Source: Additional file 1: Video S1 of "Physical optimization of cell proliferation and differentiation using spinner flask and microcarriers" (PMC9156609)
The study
The authors grow primary myoblasts from chicken embryo muscle on Cytodex 1 microcarriers (small beads to which cells attach) in spinner flasks, for cell-based meat. They vary one condition at a time (bead pretreatment with UV and collagen, serum, rotation speed, resting time between rotations, number of cells seeded) and examine cell attachment, proliferation and differentiation.

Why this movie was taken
It belongs to the part of the study in which rotation speed was lowered and resting time lengthened, and the material in the culture was then examined. It is a single-panel view that looks like transmitted light, with no fluorescent marker apparent; the microscopy method is not stated for the movie. No genetic modification was used. The exact culture settings, culture age, magnification and frame interval are not given, and no clock or scale bar is visible in the frames supplied. Playback is stated to be 5 times real speed.

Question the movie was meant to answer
Does the material in this culture change shape or position over time without external stimulation, and if so, where and in what pattern?

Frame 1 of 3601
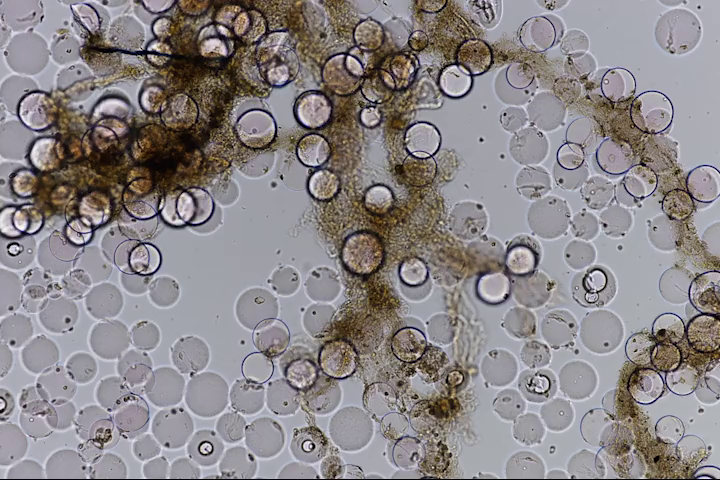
The culture has sorted itself into cell-rich tissue and largely empty carriers. Myoblasts from chicken embryo muscle first settle on Cytodex 1, whose positively charged dextran surface holds cells, then spread and divide. Here, cells and probably the matrix they secrete have bridged from bead to bead, forming branching cords that bind many beads together; the cords look dark and granular because thick material scatters and absorbs light. The densest mass packs beads tightly and sends thinner strands toward neighbouring beads, while many carriers around it look smooth and nearly bare, so growth is very uneven. Gentler, less frequent stirring probably favours such bridging, because less shear pulls neighbouring beads apart.

In other chick muscle cultures, crowded myoblasts leave the cell cycle, fuse into multinucleated myotubes and assemble sarcomeres. Spontaneous membrane depolarisation can then release calcium from internal stores, letting myosin pull on actin without any nerve. If that happens here, cords should shorten and relax repeatedly, tugging attached beads while loose beads stay still; drift would instead carry material along without rhythmic recoil.

This still frame establishes a connected tissue able to transmit force, but neither myotubes nor striations can be resolved, so differentiation and contraction remain to be shown.

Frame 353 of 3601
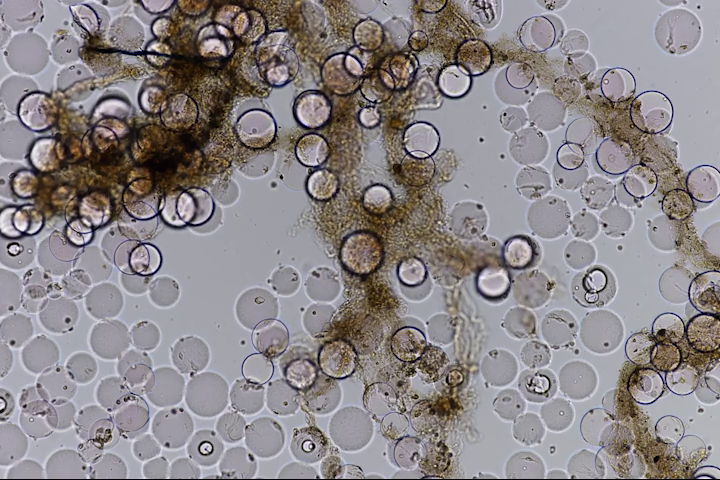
The tissue is already cycling from the opening frames: the central cord and its side branch creep slowly inward, then flick outward, five times before this frame. The branch tip, whose two carriers ride above the bare ones, shows it best. Each quick stroke takes about 7 to 14 frames and moves the upper carrier by 0.1 to 0.2 of a bead diameter, its neighbour by about two thirds as much. The slow return fills the rest of each 55 to 90 frame cycle. Beads along the cord move in step by a few hundredths of a diameter, toward the dense mass in the creep and away in the stroke, and the pale strand below the branch moves too. Bare carriers stay put, which rules out stage drift. The last creep has gone furthest, leaving the tip a quarter of a diameter inward of its start.

Repetition without any evident stimulus fits spontaneous contraction, which chick embryo muscle cultures can show one to three times a minute (PMC7221809). My working guess is that myosin tension builds in the slow phase and is lost in the quick one, because the creep keeps its pace instead of levelling off. A twitch usually shortens faster than it relaxes, however, so the quick stroke could be the active one, with tissue on the far side of the cord shortening and then stretching back.

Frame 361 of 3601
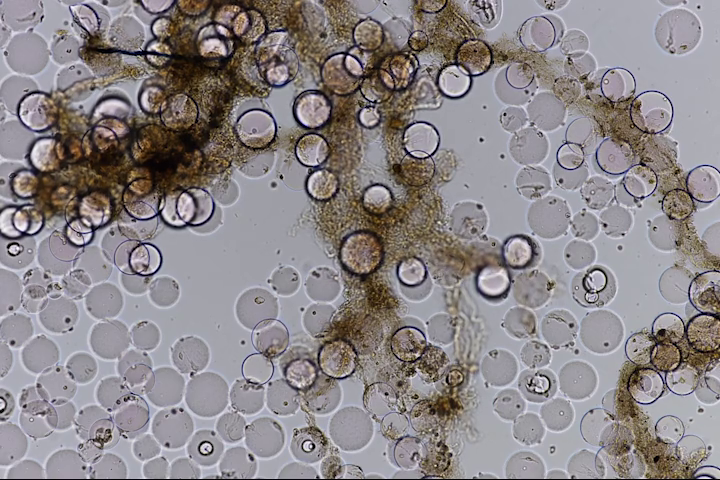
The slow pull reaches its crest. The upper branch-tip carrier gains at most a few hundredths of a bead diameter, the branch keeps its bend, and beads along the central cord stay at their most inward position, while the bare carriers hold still. No outward stroke has clearly started.

This inward excursion is larger than those before the previous strokes, so the cord can carry a pull well past the position at which it flicked back earlier. A fixed stretch threshold for release is therefore unlikely. If the slow phase is muscular, myotubes are probably still firing or holding enough calcium for myosin to keep cycling on actin. If it is instead a passive return after a quick contraction, the tissue has not yet found its resting position. Either way the next event should be a quick stroke outward along the same path.

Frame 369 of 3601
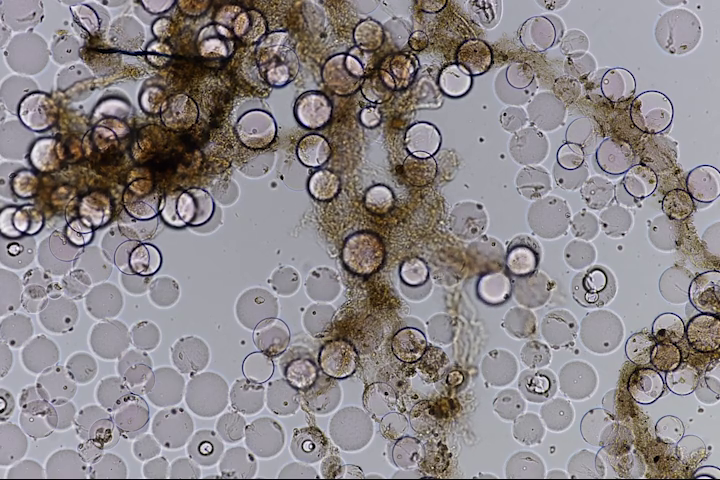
The cord makes its sixth quick outward stroke, and it is the largest so far. After a slow start, the two carriers at the branch tip swing outward by roughly a quarter of a bead diameter, and the branch straightens with them. Beads along the central cord shift away from the dense mass by a few hundredths of a diameter, while the dense mass and bare carriers stay put, so this is not stage drift.

The stroke is large because the preceding pull was long, as expected if stored tension is lost at once: calcium is probably pumped back into the sarcoplasmic reticulum, myosin lets go of actin and stretched matrix recoils. A quick contraction that always ends at about the same fully shortened position would show the same scaling, so the active phase is still not settled. The gap between the dense mass and the cord widens during the stroke, so the tie toward the mass lengthens, whether because it relaxes or because it is stretched.

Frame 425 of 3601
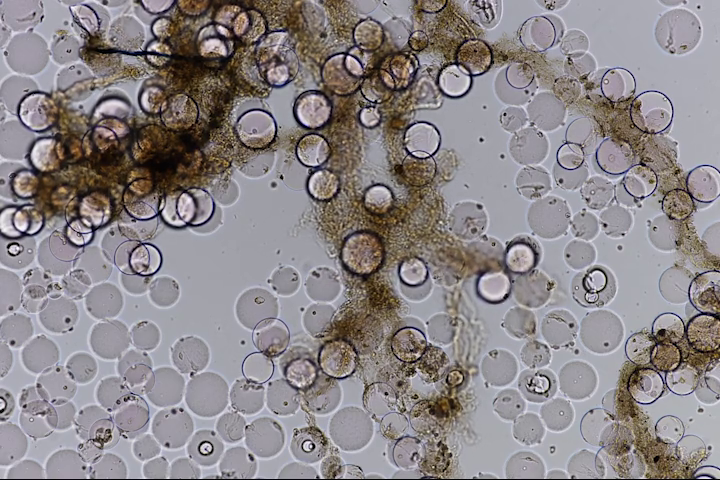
The cord finishes its outward stroke and goes straight into another slow pull. The tip carriers first complete their swing within about ten frames, then turn without any lasting rest and creep inward steadily by about a tenth of a bead diameter. Because the interval opens in mid-stroke, its two ends look almost alike although most of a cycle lies between them. Beads along the central cord go out and back with the tip, by a few hundredths of a diameter, while bare carriers and the dense mass stay put.

The lack of a resting phase matters. If single twitches were separated by quiet periods, the tip should sit still between them. Instead the tissue appears always either to gain tension or to lose it, which suggests overlapping firing of many myotubes, or steady tension interrupted by brief losses. A slow elastic return after each quick contraction would also leave no rest.

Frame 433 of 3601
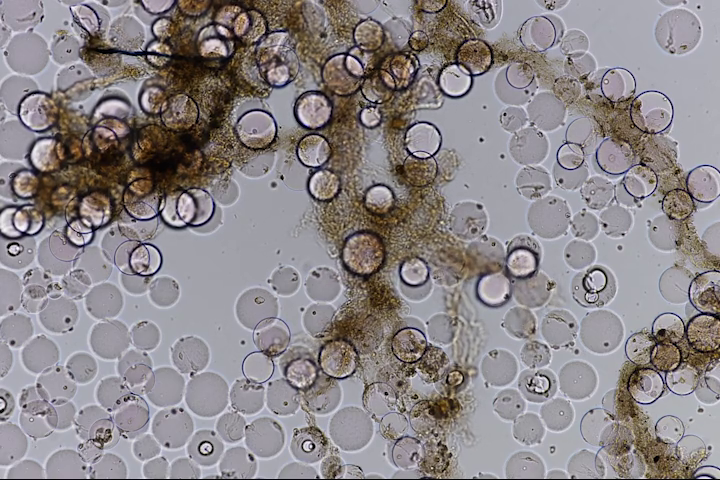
The cord makes its seventh quick outward stroke. Within these few frames the upper tip carrier swings outward by about a tenth of a bead diameter, its neighbour by about two thirds as much, so the tip pivots as it moves. Beads along the central cord shift away from the dense mass by about one or two hundredths of a diameter at the same moment, while bare carriers stay put.

This stroke is about half the size of the last one and follows a pull that lasted about half as long. Stroke size therefore tracks how far the branch had been drawn in, and the outward end point changes less than the inward one. Stretched matrix returning to one equilibrium when myosin lets go would give that result. So would a contraction that ends at a fixed degree of shortening. Cord and tip begin together as far as can be told, so the force spreads through connected tissue and is not confined to the loose tip.

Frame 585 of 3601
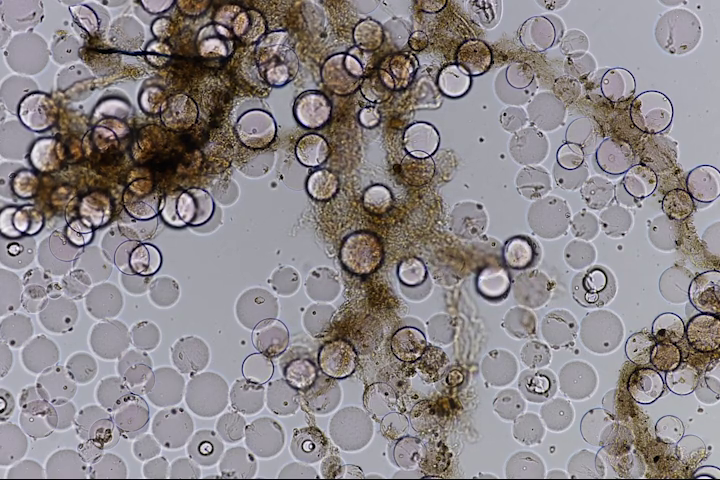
The cord completes one full cycle and then pulls further inward than before the last stroke. The branch tip creeps inward from its outward position, flicks back by about a seventh of a bead diameter near frame 505, and at once starts a new pull. By this frame it stands about a quarter of a diameter inward of where the interval began, its neighbour somewhat less. The beads of the central cord follow toward the dense mass by a few hundredths of a diameter, while bare carriers stay put.

The outward stroke this time does not reach the earlier outward limit, so some inward displacement carries over into the next pull. That partial reset fits incomplete loss of tension: some myotubes may stay active while others let go. A weaker active outward contraction would look the same. Successive pulls run at nearly the same pace, which suggests steady recruitment or steady tension more than a series of separate twitches.

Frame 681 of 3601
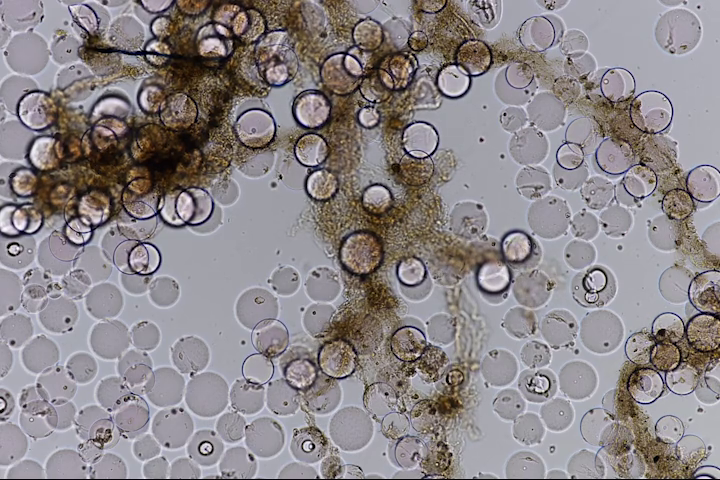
The cord reaches its deepest pull so far, with one small outward stroke on the way. The tip creeps inward, flicks back by only about a tenth of a bead diameter near frame 603, then resumes its pull at an unbroken pace and ends a fifth of a diameter further in than it began. Tension therefore carries over across an incomplete reset and builds in two ramps.

The pull does not slow as the branch moves further from its earlier positions. A purely elastic return to rest should slow as it nears its end, so the constant pace favours active tension in this phase, perhaps from myotubes firing faster than calcium is cleared.

The dense mass joins in: from about frame 640 carriers along its lower and outer edges draw inward by roughly 0.03 of a diameter, and beads of the far cord shift very slightly toward the central cord. Bare carriers stay put. The pull thus spreads through the connected network, although the mass may be generating tension of its own.

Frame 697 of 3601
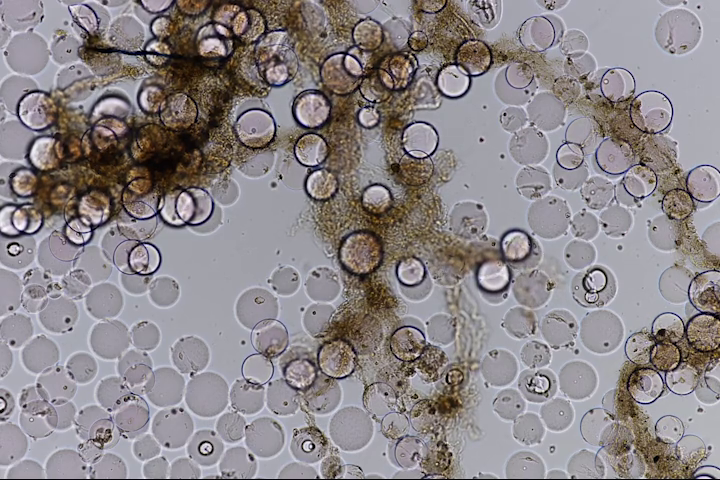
The cord nears the crest of its deepest pull. The upper tip carrier still gains about 0.03 of a bead diameter, in shrinking steps, and its neighbour slightly less; beads of the central cord also creep on toward the dense mass by under a hundredth. The dense mass keeps its tightened position, and bare carriers stay put.

The slowing suggests that the inward pull is now almost balanced by stretched matrix, or that recruitment of further myotubes is ending. Fibroblasts, present throughout chick muscle cultures (PMC8173222), could add steady non-muscle tension, but that alone would not readily explain the earlier quick strokes. A passive return approaching rest would slow in the same way, so this crest by itself does not decide which phase is active. Earlier crests turned into outward strokes with little delay, so one is probably close.

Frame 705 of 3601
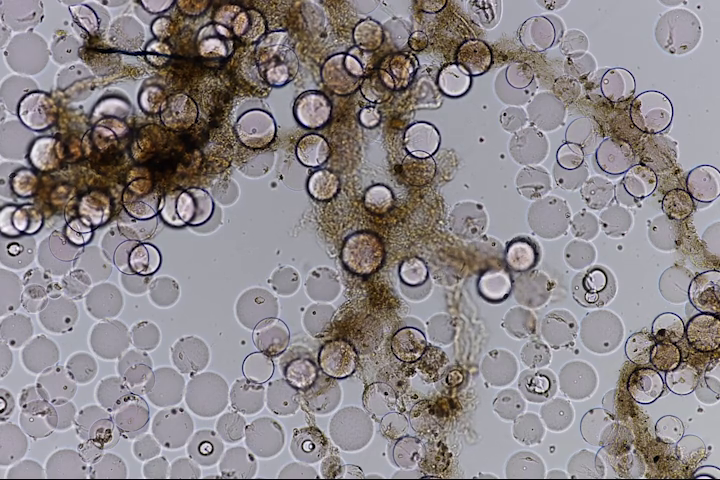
The cord makes its largest outward stroke so far. After a hesitant start the upper tip carrier swings outward by at least a fifth of a bead diameter within these few frames, its neighbour nearly as far, and their outlines refocus, so the tip tilts or drops as it moves. Beads along the central cord shift away from the dense mass by several hundredths of a diameter, and for once the carriers of the mass give back a little of their tightening at the same moment. Bare carriers stay put.

The simultaneous easing of mass and cord suggests that tension had been shared through the network and is now lost together, as if many myotubes stop, calcium is pumped away, myosin detaches and stretched matrix recoils. An active shortening on the branch side would pull the mass along in the same direction, so it is not excluded. Slow build-up followed by one quick stroke repeats the earlier pattern on a larger scale; pulsing flow of medium is now a poor explanation, because the bare carriers never respond.

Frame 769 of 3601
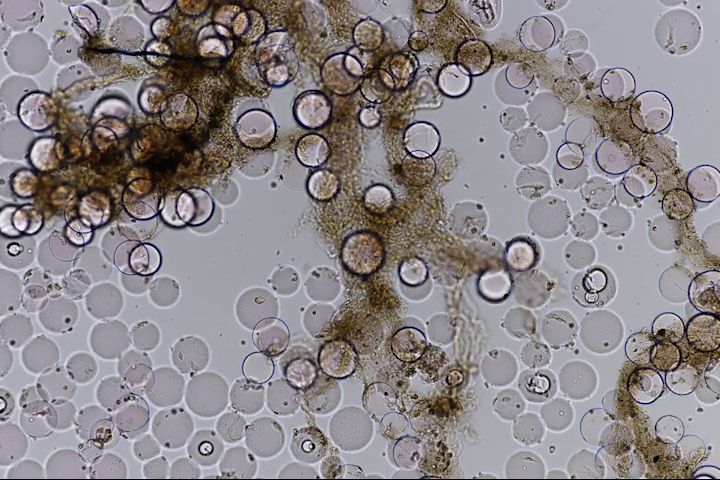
The cord completes its large outward stroke, pulls in again at once, and ends the interval at about the start of another stroke. The upper tip carrier first travels the rest of the way out within about ten frames, then creeps inward over some fifty frames by nearly a fifth of a bead diameter, its neighbour by about two thirds of that. Beads along the central cord follow in both directions by a few hundredths of a diameter, while bare carriers stay put.

The new pull starts without pause and at the same pace as those before, even after the largest stroke, so neither fatigue nor a refractory rest is apparent. If the slow phase is active, the myotubes that generate it were either reactivated immediately or never all switched off; the large stroke also stopped short of the earlier outward limit, which fits some remaining tension. An elastic return following a strong contraction would likewise begin immediately.

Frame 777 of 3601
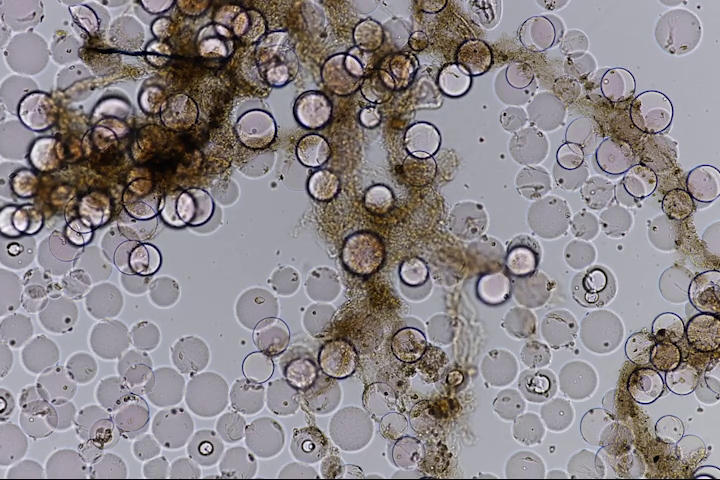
The cord makes another quick outward stroke, ending the pull that followed the large one. Within eight frames the upper tip carrier moves outward by nearly a fifth of a bead diameter, uncovering more of the bead behind it, while its neighbour moves about two thirds as far, so the tip pivots as it drops. Beads along the central cord shift the same way by one or two hundredths of a diameter, and bare carriers stay put.

The stroke carries the tip past the end of the previous one, back to about where the movie began. The tension left over from the stacked pull therefore seems to have been lost only now, in a second stroke one cycle later. Probably groups of myotubes let go at different times, with matrix recoiling against those still active. The scale and timing of the stroke match the earlier ones, so this is a new cycle and not a continuation of the last release.

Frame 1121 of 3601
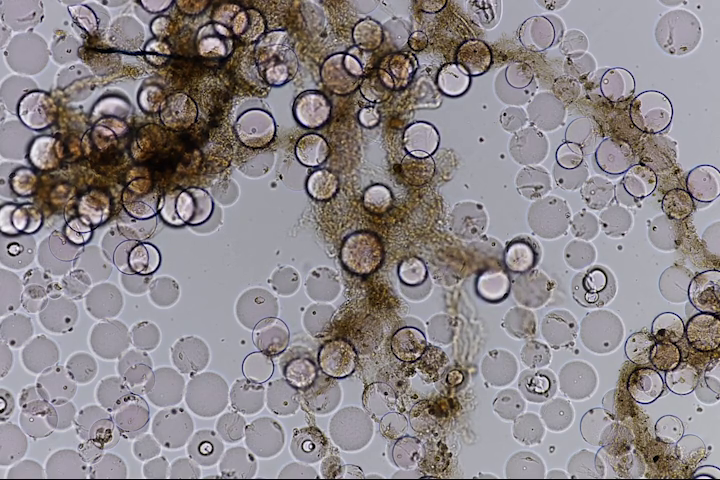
The cord keeps cycling throughout, with four complete pulls and strokes and a fifth pull under way at the end. Outward strokes begin near frames 813, 883, 974 and 1051, so cycles last about 50 to 90 frames. The upper tip carrier swings by 0.08 to 0.2 of a bead diameter in each, its neighbour by about two thirds of that, and beads along the central cord move in step by a few hundredths. The outward end point is nearly the same each time, while the inward one varies, as if each cycle resets to one equilibrium after a pull of variable length.

Toward the end the dense mass also tightens: carriers along its lower and outer edges draw inward by about 0.03 of a diameter, while bare carriers below stay put. The cord is thus a repeating oscillator with variable size, best explained by spontaneous activity of changing groups of myotubes. The mass changes more slowly, perhaps through steadier tension from myotubes or fibroblasts.

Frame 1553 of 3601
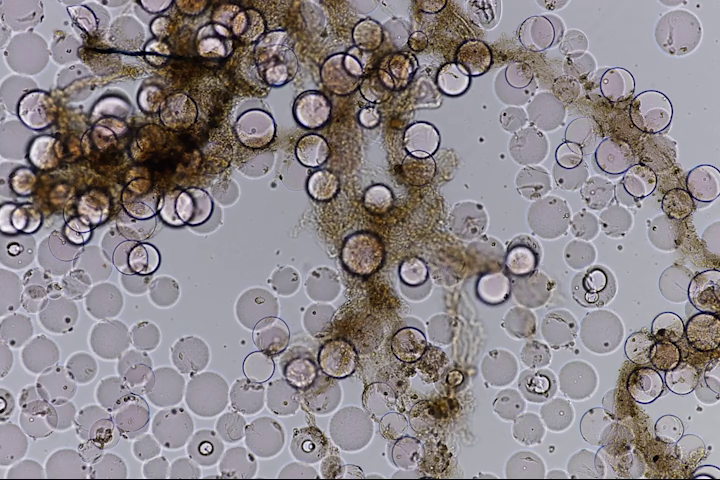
The cord goes through five complete cycles and has begun a sixth outward stroke by the end. Strokes begin near frames 1128, 1219, 1289, 1338 and 1443. The second is large, about 0.3 of a bead diameter at the upper tip carrier, and the others are 0.1 to 0.16. Cycles last about 50 to 105 frames, the longest after a stroke that leaves the tip lingering at its outward position. Cord beads move in step while bare carriers stay put.

After the large stroke the tip works about a tenth of a diameter further outward than before. The branch may have lengthened or its attachment slipped a little, or baseline tension may have fallen. Meanwhile the dense mass tightens a little more until about frame 1200 and then keeps most of that change, so its compaction does not reset with each stroke of the cord. Activity shows no sign of fatigue. Its variable size still suggests that different numbers of myotubes take part in each cycle.

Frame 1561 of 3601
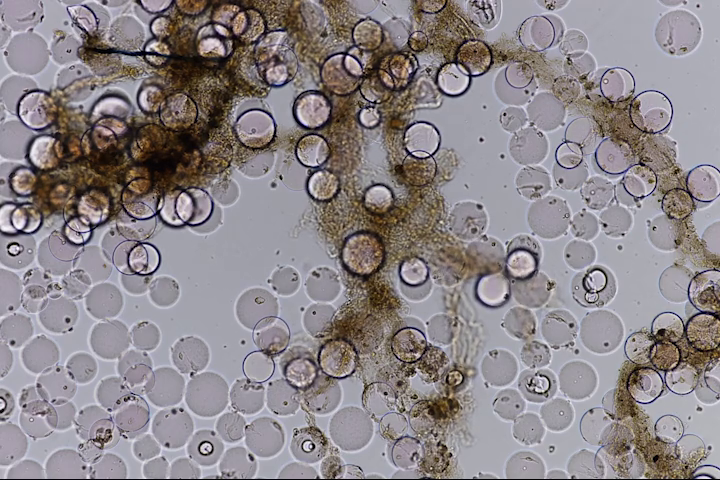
The cord is in the middle of a quick outward stroke. Within these frames the upper tip carrier swings outward by about a tenth of a bead diameter and its neighbour by about two thirds of that, uncovering a little more of the carrier behind. Beads along the central cord shift away from the dense mass by one or two hundredths of a diameter, and bare carriers stay put.

The stroke ends a pull of ordinary length, so what looked small at the tip is part of a full-sized cycle. Tip and cord move together within the same few frames, which is expected when force or its loss passes through one connected piece of tissue; the tip only amplifies it because little anchors it. Myosin letting go as calcium is cleared, followed by elastic recoil, remains the simplest account, while a quick contraction on the branch side would produce the same motion.

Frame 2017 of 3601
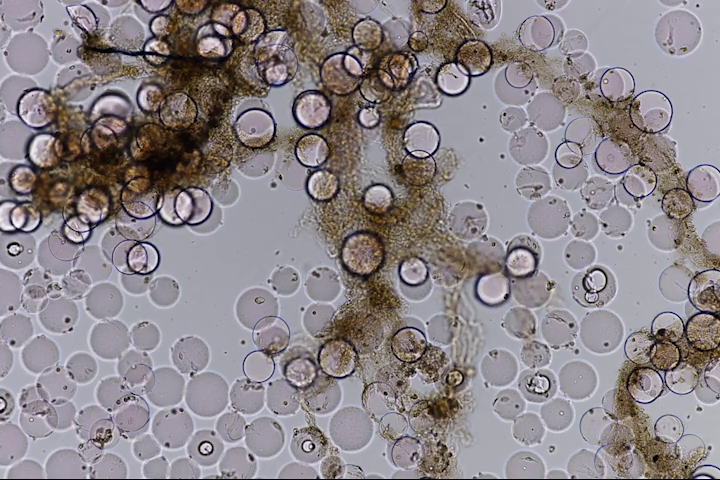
The cord continues to cycle, with at least six outward strokes and another pull under way at the end. Strokes begin near frames 1611, 1674, 1744, 1793, 1919 and 1968, and one or two weaker flicks fall between them. Most move the upper tip carrier by 0.06 to 0.14 of a bead diameter; the one near 1793 is larger, about 0.2, and is spread over several steps. Beads along the central cord move in step by a few hundredths or less, and bare carriers stay put.

Strokes are on average smaller than earlier in the movie, and their size still follows the length of the preceding pull. The stepwise stroke suggests that groups of myotubes do not always let go, or contract, together.

The dense mass also moves inward by a further 0.02 to 0.05 of a diameter, wavering on the way. Cells there may be compacting the aggregate by tension that is only partly given back.

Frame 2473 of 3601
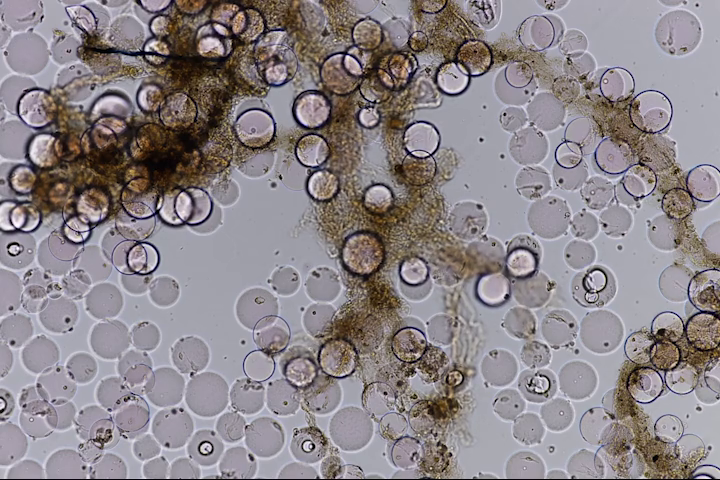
The cord does not pause: it makes seven more outward strokes, each after a slow inward pull. They begin near frames 2038, 2101, 2136, 2192, 2290, 2353 and 2437 and move the upper tip carrier by about 0.1 to 0.2 of a bead diameter. Because the first and last positions of the tip almost coincide, the interval can look quiet although the swings are clear. Cord beads follow by up to a few hundredths, and bare carriers stay put.

The dense mass now shows a cycle of its own. Its outer and lower carriers draw inward until about frame 2262, then jump back by roughly 0.04 to 0.06 of a diameter within some twenty frames, and begin to tighten again. The jump starts before the nearest stroke of the cord, so mass and cord can lose tension at different times. Both share the form of slow pull and quick return, which suggests the same contractile process in two semi-independent regions, more slowly paced in the mass.

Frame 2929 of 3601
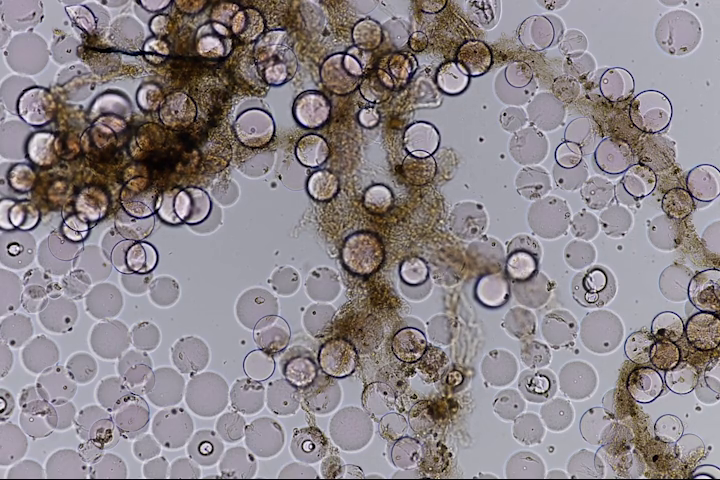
The cord cycles at its most regular so far, with nine outward strokes. They begin near frames 2500, 2556, 2605, 2654, 2710, 2766, 2801, 2864 and 2906, about every 50 frames, faster than the 75 or so of the opening part. Swings are smaller, mostly 0.06 to 0.14 of a bead diameter at the upper tip carrier, with its neighbour moving less. Cord beads move in step and bare carriers stay put. Shorter cycles leave less time to pull, which may be why each swing is smaller; a rise in firing rate or a fall in stiffness could underlie both.

The dense mass tightens again, gradually at first and more quickly from about frame 2860. Its outer and lower carriers end about 0.06 of a diameter further in, while bare carriers just below stay put. As it built and lost tension earlier, this is probably another slow pull by cells inside the mass, not its first movement. The cord keeps its own faster pace meanwhile, so no shared pacemaker is needed.

